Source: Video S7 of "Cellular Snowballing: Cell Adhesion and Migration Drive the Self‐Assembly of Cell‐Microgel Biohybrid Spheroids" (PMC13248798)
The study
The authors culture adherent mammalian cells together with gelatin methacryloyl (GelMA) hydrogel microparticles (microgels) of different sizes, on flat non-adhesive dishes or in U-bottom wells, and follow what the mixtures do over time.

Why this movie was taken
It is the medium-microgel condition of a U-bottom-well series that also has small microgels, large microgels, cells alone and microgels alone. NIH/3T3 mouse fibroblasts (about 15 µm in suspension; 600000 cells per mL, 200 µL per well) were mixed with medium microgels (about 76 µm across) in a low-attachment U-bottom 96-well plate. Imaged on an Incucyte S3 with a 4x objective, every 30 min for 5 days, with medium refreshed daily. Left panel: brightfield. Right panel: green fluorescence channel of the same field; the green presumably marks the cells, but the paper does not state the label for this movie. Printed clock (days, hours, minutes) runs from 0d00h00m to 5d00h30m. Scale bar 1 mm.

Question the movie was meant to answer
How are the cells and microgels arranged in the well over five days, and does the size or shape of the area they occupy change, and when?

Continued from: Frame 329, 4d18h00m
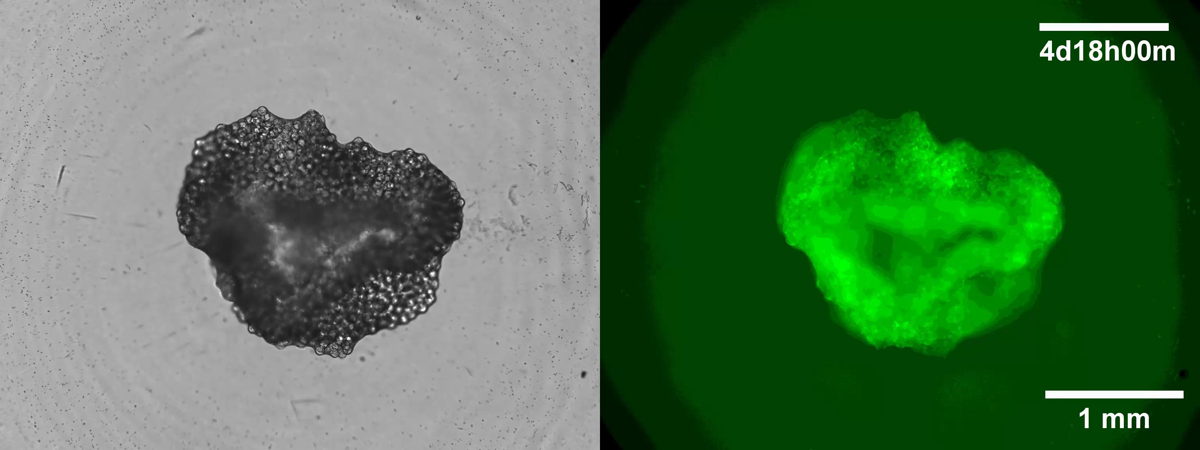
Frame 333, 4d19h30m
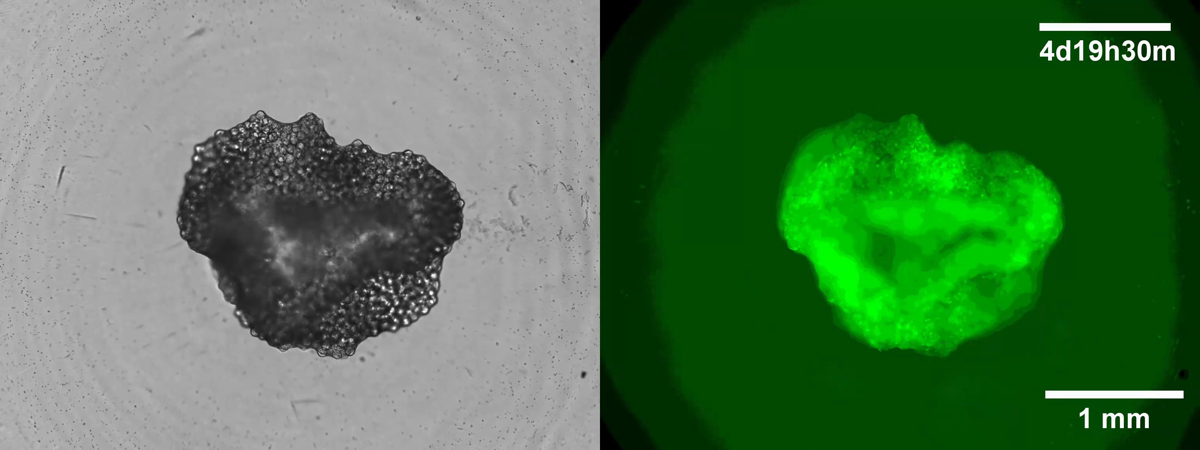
The fibroblast-microgel bed shows almost no change over these 1.5 h, staying near 2.1 by 1.8 mm with the same knobs and notch. Its projected area falls by less than 1%, as expected if the very slow contraction continues, but the interval is too short to tell that from a true balance between cell tension and packed beads. Its creep toward the upper side has stopped, and the whole bed slips back by about 0.02 mm.

Presumed cell signal stays in the same places: dense and speckled in the upper lobe, patchy in the lower-right flap, and weak in the core's crease and the patch to its left. The fibroblasts therefore show no visible redistribution at this scale. The lower-left margin looks brighter by the end, but the upper lobe, the flap and the empty background all rise by a similar 7-10% at the same time, so this is not evidence of growth.

The crease does not widen or lengthen, and it passes slightly less light by the end, probably through a small focus shift, so my suggestion that it was deepening gains no support.

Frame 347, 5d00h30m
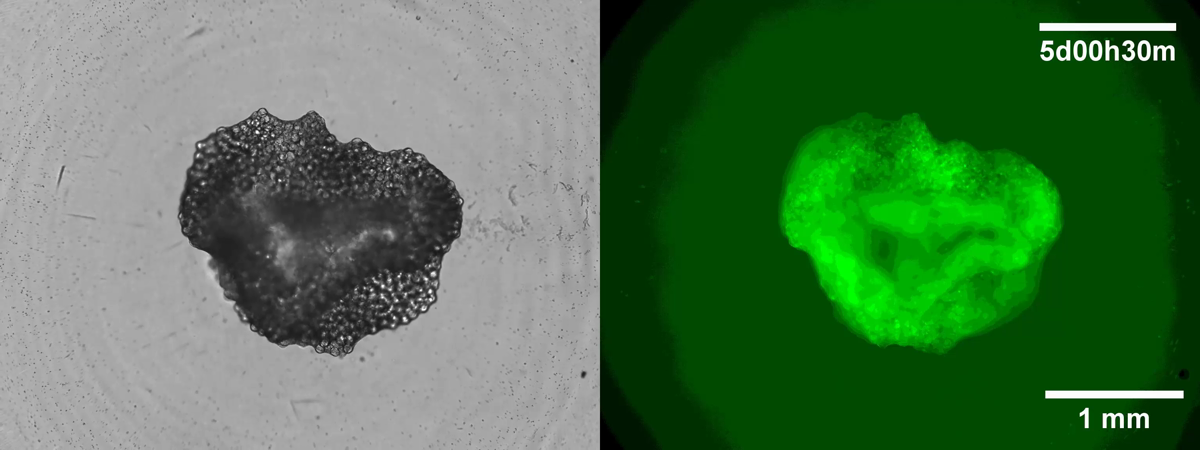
The fibroblast-microgel bed ends the five days still tightening very slowly while holding its shape. It stays near 2.05 by 1.8 mm, with the same knobs and notch, and its projected area falls about another 1% over this interval. Compared with 4d06h00m, when the margin was in the same focus, the area is about 5% smaller, so contraction has slowed to roughly a quarter of a percent per hour but has not visibly stopped. Packed beads probably resist most of the cell tension by now. Cells that pull less, or contraction hidden in depth, could look the same.

Microgels in the upper lobe and lower-right flap remain rounded and separate, so the bed's halving in width since the start probably reflects packing, folding and stacking rather than beads fusing or dissolving.

Presumed cell signal keeps its pattern: speckled in the upper lobe, patchy in the lower-right flap, weak in the crease. The lower-left margin dims by the end as its texture softens, so its earlier brightening was not lasting growth, and this slight fall is not evidence of cell death.

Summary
Fibroblasts and gelatin microgels start as a loose granular bed, with presumed cell signal in the pores between beads. Cells probably attach to the beads and to one another, bridge neighbours and pull through actomyosin, turning the bed into a connected, contracting body; neither adhesions nor force is seen directly. The bed narrows from at least 4.3 to about 3.2 mm in two hours and 3.0 mm by 6 h, tearing around a core. The microgel-only well barely moves, so beads sliding down the bowl explain little of this. From 6 h to 1d06h30m mainly its height shrinks, as loose strands are drawn in; later its width falls too. The last visible gaps close by 2d03h30m, leaving a heart-shaped body that keeps shrinking, mostly from its margins. From about 3d17h the loss slows to roughly a quarter of a percent of its area per hour and continues to the end, at about 2.05 by 1.8 mm, perhaps because packed beads increasingly resist cell tension. Margin beads stay rounded and separate, so packing, folding and stacking explain the smaller footprint better than bead fusion or dissolution.

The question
The occupied area shrinks and changes shape. A bed overfilling the field (0d00h00m) becomes a torn, squarish sheet by 6 h, a heart-shaped body with a narrow lower gap (1d16h30m), a continuous heart (2d10h00m), then a compact, lobed body (4d06h30m, 5d00h30m). Its footprint falls from at least 12 to about 2.7 mm², under a quarter of the original; the cropped start prevents an exact value. Loss is fastest in the first two hours, about 2% per hour from 6 to 18 h, about 1.2-1.5% per hour until the gaps close, 0.6-0.9% per hour until 3d17h, then about 0.25% per hour with no clear stop. Presumed cell signal runs among the beads throughout, but patchily. The movie answers timing and footprint clearly, arrangement only partly: depth, individual cells and volume are unresolved. The microgel-only well shows that cells are needed for the contraction, but not which cell forces drive it.

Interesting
1. The bed tears within the first hours, partly at gaps present from the start, then closes its gaps from their corners. Early tension may outrun bead-bead bridging, with cells later pulling the gap edges together. The closure is certain; the mechanism is moderately likely. Inhibiting myosin with blebbistatin after tearing should stop closure if tension drives it.

2. The notch between upper lobes, traceable to the outer edge of the upper strand at 6 h, persists in softened form to day 5. Uneven early seeding or tearing may set the final shape. Confidence is moderate, from one well. Replicate wells with tracked fluorescent beads and measured initial packing could test whether early defects predict final outlines.

3. Margin and core focus at different heights, suggesting a cup, and presumed cell signal stays weak in a core crease and patchy in the lower-right flap. Folding may concentrate where cells are few and the sheet is thin. The height difference is fairly sure; the link to folding is a guess. Confocal or light-sheet imaging with nuclear and actin labels would map cell density against curvature.

